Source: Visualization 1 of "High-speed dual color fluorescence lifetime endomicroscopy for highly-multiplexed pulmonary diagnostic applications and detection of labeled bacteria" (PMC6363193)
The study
The authors build a laser-scanning endomicroscope that images through a coherent fibre bundle of about 30,000 cores, and test its intensity and lifetime modes on fluorescent microspheres and on ex vivo human lung.

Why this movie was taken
It tests the conventional, intensity-only mode (single APD detector, no lifetime information) on tissue. The sample is ex vivo human lung, from normal areas of surgical resections for carcinoma, with added live monocytes about 9 µm across labelled with Calcein (green). Lung connective tissue (elastin, collagen) also autofluoresces green under blue light. There is one circular panel, drawn as a polar plot with angles in degrees and radial labels 100 to 500 (units not given). Black-green-white colour shows APD voltage, 0 to 1.6 on the bar; settings were constant and bright features may saturate. Field of view 500 µm. Acquired at 10 frames per second; no clock is printed and the file contains many repeated frames. Whether the fibre was moved is not stated.

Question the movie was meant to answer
What can be made out of lung tissue and labelled cells through the fibre in intensity-only mode, given the tissue autofluorescence?

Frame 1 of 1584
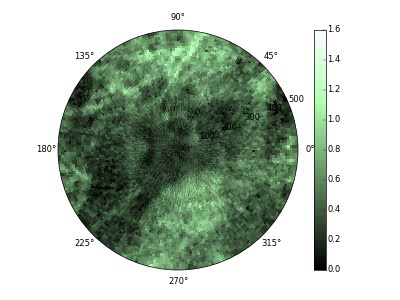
The tissue is resected human distal lung, where elastin and collagen fibres form the scaffold of the airspaces. In the breathing lung, elastin gives the walls their recoil and collagen limits their stretch. Here ventilation and blood flow have stopped, but the matrix still fluoresces, because its crosslinks and related fluorophores are part of the fibres themselves. The second component is added live monocytes, blood-derived immune cells that in the body can enter tissue and become macrophages. Calcein fills their cytoplasm and, if loaded as the usual ester, is switched on by esterases and held in by an intact membrane, so each live cell should look like a compact bright body about 9 µm across, under one-fiftieth of the field. The test is whether brightness and shape alone can separate such cells from matrix glowing in the same band.

At the start, matrix probably supplies most of the signal: broad, patchy areas of intermediate intensity surround darker zones, with a few streaks that may be fibre bundles. The dark zones could be airspaces or tissue lying away from the fibre tip. No near-saturated, cell-sized body stands out; the few small brighter specks are too weak and too coarsely sampled to call monocytes.

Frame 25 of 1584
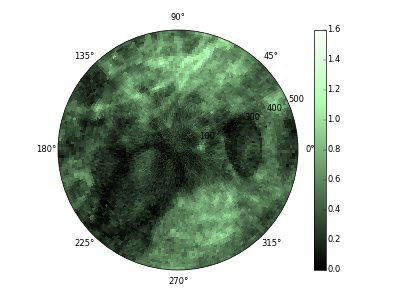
The matrix itself did not change. Its signal briefly drops almost everywhere, leaving a dark disc with a ring at its centre and some glow at the edge, then the same streaked fibres and broad bright patch return. Bleaching or matrix damage would not reverse like this, so the tissue probably lost contact with the fibre tip, perhaps across an air bubble.

After contact returns, two sharply bounded dark ovals interrupt the matrix where it was previously diffuse. The smaller is roughly 80 by 140 µm, within the range of a human alveolus, so they could be airspaces framed by elastin-rich walls. Their abrupt appearance, smooth dark rims and dimly glowing interiors fit trapped air bubbles at least as well, perhaps air pressed out of the lung.

A compact speck beside the smaller oval brightens and persists, shifting slightly with the oval as one piece of tissue. Near cell size but far from saturation, it is a candidate monocyte, though a fibre seen end-on could look alike.

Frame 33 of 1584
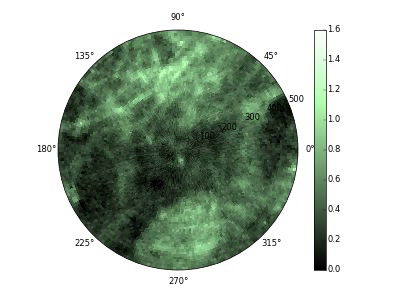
The matrix seems to be deforming and refilling the gap beside the candidate monocyte. The smaller dark oval first shrinks to about half its width while fibre signal around it weakens. All signal then vanishes, even the diffuse glow, and the same streaked bundles and broad bright patch return at similar strength without either rimmed oval. Fluorophores built into elastin and collagen cannot disappear and recover like this, so the fibre probably lifted off and landed again, although a break in illumination is possible.

Fixed alveolar walls should have kept their outline, so the earlier reading of the ovals as airspaces is now weaker than trapped air bubbles that were squeezed and released. A soft airspace pressed shut could still look similar.

The speck survives and moves about 50 µm, roughly with the neighbouring matrix, so it is lodged in or attached to the tissue. That fits an adherent monocyte or a matrix spot equally, and its unsaturated brightness does not settle which.

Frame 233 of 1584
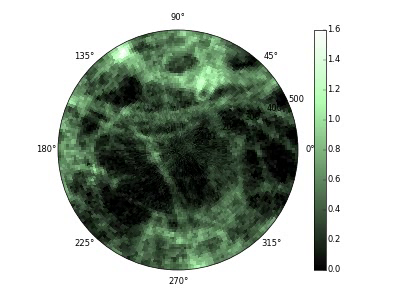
The lung's alveolar scaffold is now probably in view: thin glowing strands form a mesh that frames several dark spaces. One slender strand, roughly 10 to 20 µm wide and about 200 µm long, divides two spaces, each some 150 to 200 µm across. This fits neighbouring alveoli sharing an elastin-bearing septum and argues for true airspaces, unlike the earlier rimmed ovals. Little matrix fills an airspace, so it stays dark.

The tissue apparently changed only once on the way: a smooth-edged dark zone was replaced by dense matrix with a broad, straight band some 50 µm or more wide, perhaps a vessel or airway wall or a connective-tissue septum. Signal was then lost over much of the field twice, and each time the same band came back, so contact failed without altering the matrix. The open mesh was reached by sliding from there. A dark-rimmed round body about 60 µm across kept its place beside a dark cleft as the tissue slid, so it is a small vessel, airspace or bubble held in the tissue, not one loose in fluid.

The candidate monocyte can no longer be followed. One patch at the field's edge nears saturation, but at about 30 µm or more it is too large for a single monocyte; clustered cells or dense matrix could explain it.

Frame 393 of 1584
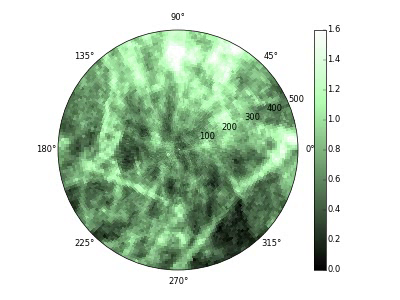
The fibre tip now rests on much denser connective tissue, where elastin- and collagen-rich walls lie so close that little empty airspace remains. The matrix signal was lost three times on the way, once completely, and each return showed different tissue: two open meshes of moderate brightness, then this dense region at about twice their typical signal. The probe therefore probably lifted and landed on new sites. With settings constant, the stronger glow means more fluorescent matrix near the tip, either because this region is richer in fibres or because pressure has stacked collapsed alveolar walls.

Straight strands about 20 µm wide, one running over 300 µm, meet at sharp junctions, which suggests septa or fibre bundles held under tension. A dark space beside them, probably an airspace, has narrowed while a neighbouring junction of strands stayed recognisable; that fits soft walls being squeezed or sliding past the tip.

Patches some 50 µm across now saturate, but none resolves into a round body standing clear of the matrix. Thick matrix is the likelier reading, though clustered monocytes are possible, and against this background a single Calcein-filled cell would lose much of its contrast.

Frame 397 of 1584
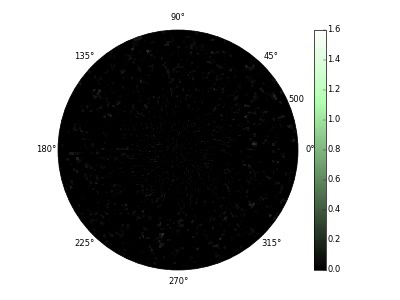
The lung tissue has probably lost its optical link to the fibre rather than changed itself: within three frames the densely packed matrix, its taut strands and the saturated patches all fall to faint, structureless noise. Elastin and collagen fluorophores are built into long-lived fibres, and monocytes losing Calcein through damaged membranes would dim separately, leaving the matrix glowing. Only something shared by both, such as the tip lifting away or the excitation being interrupted, explains a loss this uniform. No residual glow remains to show retreating tissue, so this frame cannot separate the two.

The blackout does give a baseline. The dark spaces between strands, at roughly 0.1 to 0.3 V, were well above the near-zero signal seen now. If they are airspaces, they probably carried glow from walls above or below, or light leaking between fibre cores. Such haze would lower the contrast of a single labelled monocyte even within an empty alveolus.

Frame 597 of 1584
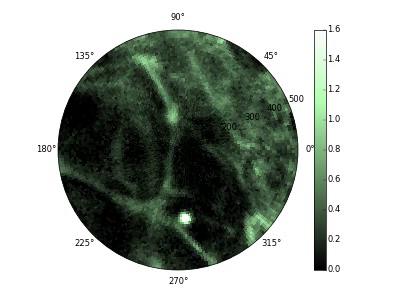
Labelled monocytes have probably now entered the field. The first contact after the blackout shows about 15 saturated bodies, mostly 20 to 35 µm across, over matrix of about 0.4 V; before it, the matrix saturated only in patches continuous with strands. Lung tissue cannot gain so many cells in moments, so monocytes were probably added, or the probe moved to where they lay.

The fibre then lifts and lands several times on different tissue, open mesh or dense matrix. Between landings the matrix fades while saturated bodies remain, some drawn into arcs. Excitation is therefore on, and bodies that need no surrounding fibres fit Calcein-filled cells in fluid. In other work, lifting the fibre off lung likewise reveals labelled bacteria that have not stuck to it (PMC5755507).

In the latest mesh, two saturated bodies, one on a thin septum and one near a junction of strands, slid about 80 to 95 µm with the walls, so both are lodged there. The septal body then fell from 1.6 V to about 1.0 V without leaving its strand while the other stayed saturated. A small depth shift explains this better than sudden Calcein loss, and it means a dim knot on a septum can still be a cell. At roughly 17 to 28 µm, both exceed a 9 µm monocyte unless saturation and blur enlarge them; small clusters or autofluorescent alveolar macrophages remain possible.

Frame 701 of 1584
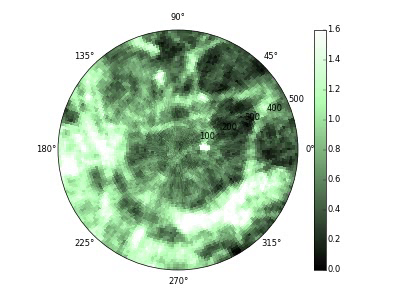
Labelled monocytes are probably both trapped against the tissue and loose in the fluid between tissue and fibre, as the probe lifts and lands several times. The matrix glow first fades to almost nothing. The next mesh then carries about ten saturated bodies, mostly 20 to 30 µm across, which shift the same way as the walls by roughly 40 to 75 µm, so most are probably held there.

On later lifts, saturated bodies and clumps stay lit on a near-black background. Needing no surrounding fibres, they are unlikely to be matrix spots; Calcein held inside intact cells fits best, though shed autofluorescent macrophages remain possible. They change place and number between views, and some are drawn into arcs, probably because cells drifted while the beam scanned, so their widths overstate cell size. One returning area of matrix holds hardly any, so the cells are unevenly spread. In a thin mesh, two bright bodies lie along one strand, perhaps settled or trapped there.

The tip then reaches much brighter, probably compressed, connective tissue. One roughly 20 µm body still stands out over a dimmer area, but a curved band about 300 µm long saturates as strongly, perhaps an airway or vessel wall. Intensity alone therefore finds a cell only where its surroundings are dimmer, and dense matrix can hide one.

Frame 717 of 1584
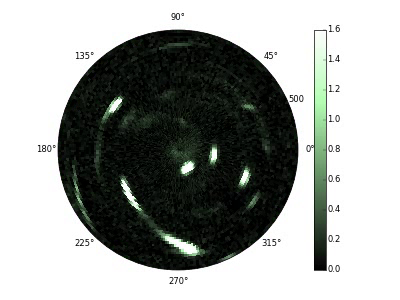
The lung tissue first slides and deforms beneath the fibre, then is lost from view, and the labelled monocytes stand out alone. During the slide, the saturated body of about 20 µm travels roughly 50 µm in nearly the same direction as the neighbouring strands and the saturated curved band. It is therefore lodged in or stuck to the tissue, as an adherent monocyte would be, although a bright matrix spot remains possible.

The matrix then disappears abruptly while several bodies still reach 1.6 V. Excitation must be on, so this time the tissue has probably separated from the tip, leaving Calcein-filled cells in the fluid between them. Their positions change completely between views. Thin concentric arcs come first, then fewer, more compact bodies with some long tails. Fluid drawn in by the lift probably swept cells past the scanning beam and then slowed. The arcs record movement rather than cell shape, and passive flow explains it better than crawling, which is far too slow.

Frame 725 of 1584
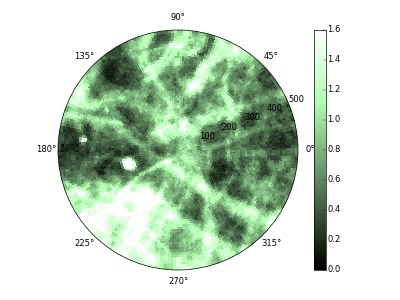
The lung tissue has come back against the fibre, probably squeezing out the fluid that carried loose monocytes. Matrix returns first as soft folds, mostly at 0.3 to 0.6 V with a brighter curved band. One cell-like signal is still drawn into an arc about 130 µm long while a neighbouring body is round, so some cells were probably still drifting as others became trapped. A sharper, brighter mesh then replaces the folds, and no arcs remain.

Its strands frame dark compartments roughly 50 to 80 µm across, smaller than typical inflated human alveoli (about 200 µm), which fits deflated, compressed airspaces. Two saturated bodies sit in a darker gap. The one about 15 µm wide is a good match for a single Calcein-filled monocyte; the other, about 30 µm and unsmeared, could be a cluster, a macrophage or a cell enlarged by saturation. Nearby matrix saturates over some 200 µm, where a monocyte would be invisible. Detection therefore depends on where a cell lies.

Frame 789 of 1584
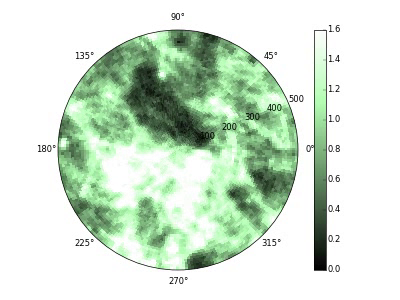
The lung tissue is being dragged and squeezed beneath the fibre. Two bright bodies first travel about 50 to 75 µm in broadly the same direction as the nearby saturated matrix, so they were probably held in or against it. They then dim while that matrix still saturates; a small change in depth explains this better than both cells losing Calcein together.

The dark space opens to roughly 150 µm across, then narrows to about 75 µm as its walls close in. The dense matrix below slides toward it, then partly back, which fits changing pressure on a soft airspace or fluid-filled cleft, not remodelling. A saturated body within the space, about 20 by 35 µm, disappears during the narrowing. A loose monocyte or small cluster was probably expelled or covered, whereas a fixed matrix spot should have followed the walls.

One body about 15 µm wide remains at the space's edge, a good single-monocyte candidate. Matrix saturated over more than 200 µm could still hide others.

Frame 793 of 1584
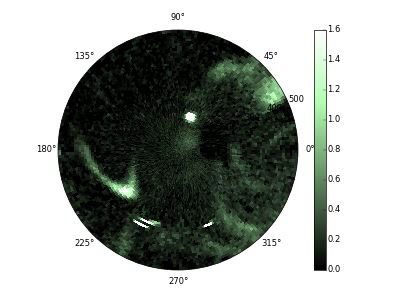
The lung tissue has probably pulled away from the fibre, leaving a fluid gap in which labelled monocytes stand out again. Matrix that saturated across more than 200 µm falls to roughly 0.1 to 0.3 V, while several bodies still reach 1.6 V, so excitation is on. A patch near 1 V at the edge may be tissue still close to the tip.

One round body, about 23 µm wide, glows with no supporting strand. A Calcein-filled monocyte enlarged by saturation, a small cluster or a shed macrophage would fit; it cannot be traced to the earlier candidate. Others register only as thin saturated dashes with dark gaps between neighbouring scan lines, so these cells probably moved too fast to be sampled whole. Such speed suggests flow drawn in by the lift, with the round cell in slower fluid or stuck to the fibre.

The hooked band, about 200 µm long and bright at its bend, is softer and graded. It could be a retreating matrix fold or a drifting cell or clump.

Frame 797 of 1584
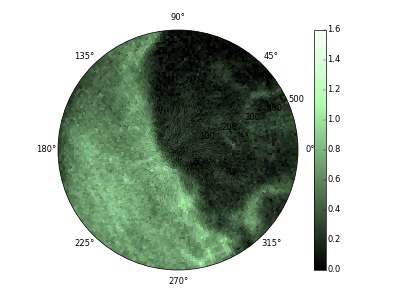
Lung connective tissue has probably come back against part of the fibre tip, displacing the fluid that carried the monocytes. In one step, a continuous sheet of matrix at about 0.5 to 0.9 V covers nearly half the field, ending at a smooth, slightly brighter margin. It shows little of the earlier alveolar mesh, so it may be a broad septum, a vessel or airway wall, or collapsed alveolar walls pressed together. Leaked Calcein is less likely, because the fluid just before was nearly dark.

Beyond the margin, tissue is probably out of contact across fluid or air, although a large airspace would also be dark. A curved strand bounding a dark pocket roughly 70 µm wide could be an alveolar wall.

No saturated body remains. The round body's former site is still dark, so it was not masked by matrix but moved away or out of depth, which weakens the idea that it was stuck to the fibre. At these levels, the sheet should not hide a saturated cell in front of it, but cells behind it could be missed.

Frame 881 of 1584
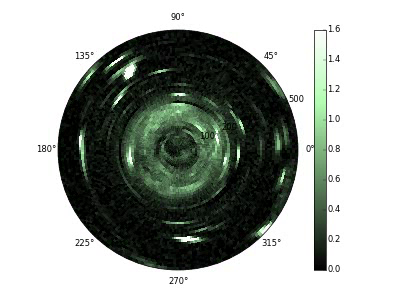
Labelled monocytes now stand out clearly in thin-walled lung. After cells streak through a dark gap and crowd past returning tissue, several round bodies reach 1.6 V against an open mesh mostly below 0.8 V, most without following any strand. They are similarly sized, mostly about 20 to 30 µm, so they are more likely single cells enlarged by saturation and blur than clusters; macrophages remain possible.

As the tissue slides beneath the fibre, finally by about 90 µm, most bodies travel with nearby walls, so they are probably stuck or trapped. Three neighbours that began 45 to 50 µm apart draw in to about 25 to 35 µm, with a different pair touching at different moments, and then move together. A shifting wall or local fluid probably pushed them into contact; seconds are too short for much crawling.

Contact then breaks up and the mesh smears into arcs. A different mesh returns briefly with a few saturated bodies, one at the end of a curved strand, before monocytes again become concentric arcs on a near-black background, fitting fast flow in a fluid gap. The remaining 230 µm disc of matrix-level glow, centred on the scan, is probably tissue lost or regained mid-scan, not a round airway or vessel.

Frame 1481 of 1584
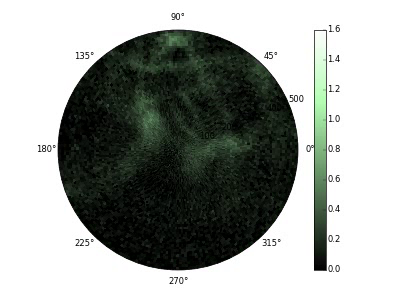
Connective tissue is now all that shows; no compact saturated body has appeared since the last monocytes drifted out of view. At first saturated bodies still streaked through a dark gap, and the mesh that followed held none clearly separate from its strands. When that tissue lifted away, up to three bodies drifted in dark fluid in different directions, so they were loose. One stayed round and about 20 µm wide while falling below 1 V, so saturation alone does not make these bodies wider than 9 µm; blur or a larger true size must contribute. It lost over half its signal without broadening, which fits bleaching or Calcein leaking from a damaged cell better than loss of focus. A fainter patch some 35 to 50 µm wide was probably a cell out of focus.

All signal then vanished. Later landings found varied matrix only: a single band about 70 µm thick, bright walls around dark spaces up to roughly 140 by 300 µm, and dense sheets. Even near-black backgrounds showed only faint specks, so the probe had probably left the region holding cells, the cells had been washed away, or another piece was imaged; loss of Calcein cannot be excluded.

Hazy patches, mostly 0.1 to 0.3 V, now replace sharper strands seen just before. The tip has probably drawn slightly away, since bleaching would dim fibres but keep their edges.

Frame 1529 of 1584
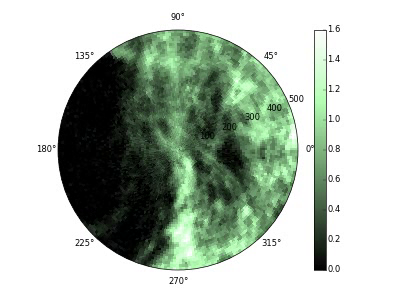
Dense lung connective tissue has come into contact with part of the fibre, and probably presses harder as it slides. The matrix returns with a sharp, nearly straight margin and strands of about 0.3 to 0.6 V, then mostly brightens to 0.6 to 1.2 V. The margin and a bright patch near it shift together by roughly 80 µm, go back, and shift again, so the tissue slides as a sheet. Signal beyond the margin is near zero, darker than most earlier airspaces, so the margin is probably a cut or pleural edge, or the wall of a large airway or vessel.

A ring about 70 µm across appears briefly, perhaps a small vessel or alveolar wall. A band about 230 µm long and 35 to 55 µm wide then emerges, probably a septum or bundled walls.

No distinct monocyte is visible. Saturated patches merge with the matrix and could hide cells, whereas the weaker matrix seen just before could not have hidden one at the tip.

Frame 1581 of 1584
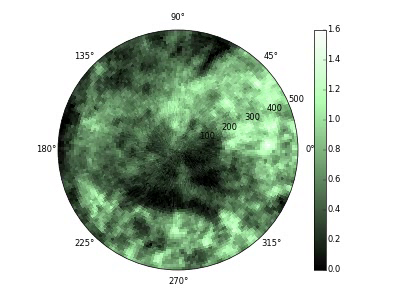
The lung tissue is sliding and folding beneath the fibre, with contact lost and regained across parts of the tip. Matrix first fills the formerly dark side as looped, densely packed strands. These move together by about 40 µm while a nearby dark space widens to roughly 180 µm, so a soft airspace or fold is probably being pulled open. Nearly half the field then falls dark behind a smooth margin, and matrix refills it. Dark areas with differently oriented edges make the previous note's cut or pleural edge less likely than partial contact.

Two compact saturated spots, about 15 to 25 µm across, appear briefly at separate sites. One lies beside a dark pocket, so each could be a lodged monocyte or a dense matrix knot.

The final matrix is hazier and encloses a dark crescent about 200 µm long, perhaps a compressed airspace. Its small near-saturated patch merges with the surrounding tissue, so no monocyte can be identified: intensity alone separates cells from matrix only where the background is dim.

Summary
Resected lung provides a scaffold of elastin and collagen, whose built-in fluorophores glow without living cells. Added monocytes glow because intact cells hold Calcein in their cytoplasm. Contact with the fibre tip probably governed most of what appeared, as tissue was pressed, dragged and released. Timing is given by frame, because repeated frames make real durations uncertain.

The movie falls into three stretches. From 1 to 394 only matrix can be identified: patchy areas, an open and probably alveolar mesh by 233, and dense, taut strands by 393. Early contact losses often returned the same tissue, so its fluorophores had not been lost. After a blackout at 397–406, about 15 saturated bodies were present at 409, and such bodies recurred until about 940: over mesh (616–628, 808–865, 874), over dense tissue (701, 725), and alone in fluid gaps (505, 574, 717, 916). They are probably monocytes, added or reached during the blackout. The last ones drifted and dimmed at 922–973. After a second blackout, from 991 to 1584, many landings showed matrix with no identifiable monocyte. Nothing showed growth, remodelling or clear cell crawling.

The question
The movie answers it partly. Intensity alone shows lung architecture: strands framing dark spaces (233, 597), dense connective tissue (393) and partial tissue contact (797). It also shows probable monocytes where the background is dim, at 1.6 V against matrix mostly below 0.9 V (409, 597, 616, 858) or in fluid (717). The stretches without such bodies act as a rough internal comparison: there, cell-sized matrix spots stood at most about 0.6 V above their surroundings, whereas the bodies stood up to 1.5 V above. It is not a true control, because the site and perhaps the tissue piece changed. Intensity fails in dense tissue, where matrix also saturates (701, 725, 789) and could hide a cell, and for a cell slightly out of focus: a septal body fell from 1.6 to about 1.0 V at 592–598 and then resembled a knot of matrix. Roundness helps, but blur enlarges cells and motion draws them into arcs. Other work reports that green lung autofluorescence can mask labelled cells in intensity images and that lifetime helps (PMC9951616). Without lifetime data here, no single body is proven to be a monocyte.

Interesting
1. Some bright bodies travelled with the tissue (580–592, 616–622, 701–712, 808–865), while others changed place freely in fluid. Monocytes may be partly adherent, or simply trapped under the probe. Co-movement is clear; adhesion is uncertain. Hold the probe still, apply graded flow, and compare integrin-blocked cells and cell-sized beads.

2. Many bodies looked 20–30 µm wide, although the monocytes measure about 9 µm. One drifting body was still about 20 µm wide below saturation (931–946), so saturation is not the whole cause. Blur of cells lying beyond the bare tip is likely, but clusters or resident autofluorescent macrophages could contribute. Image 9 µm beads and suspended cells at known distances, image the same lung before cells are added, and stain for CD68 and a separate monocyte tracer.

3. Dark spaces narrowed and widened as walls moved (393, 789, 1555), suggesting soft airspaces that deform under the probe. Deformation is fairly convincing; elastic recoil is not shown, and sliding, fluid or air pockets could mimic it. Measure probe force during repeated indentation of inflated and deflated lung, image depth, and compare elastase-treated tissue.

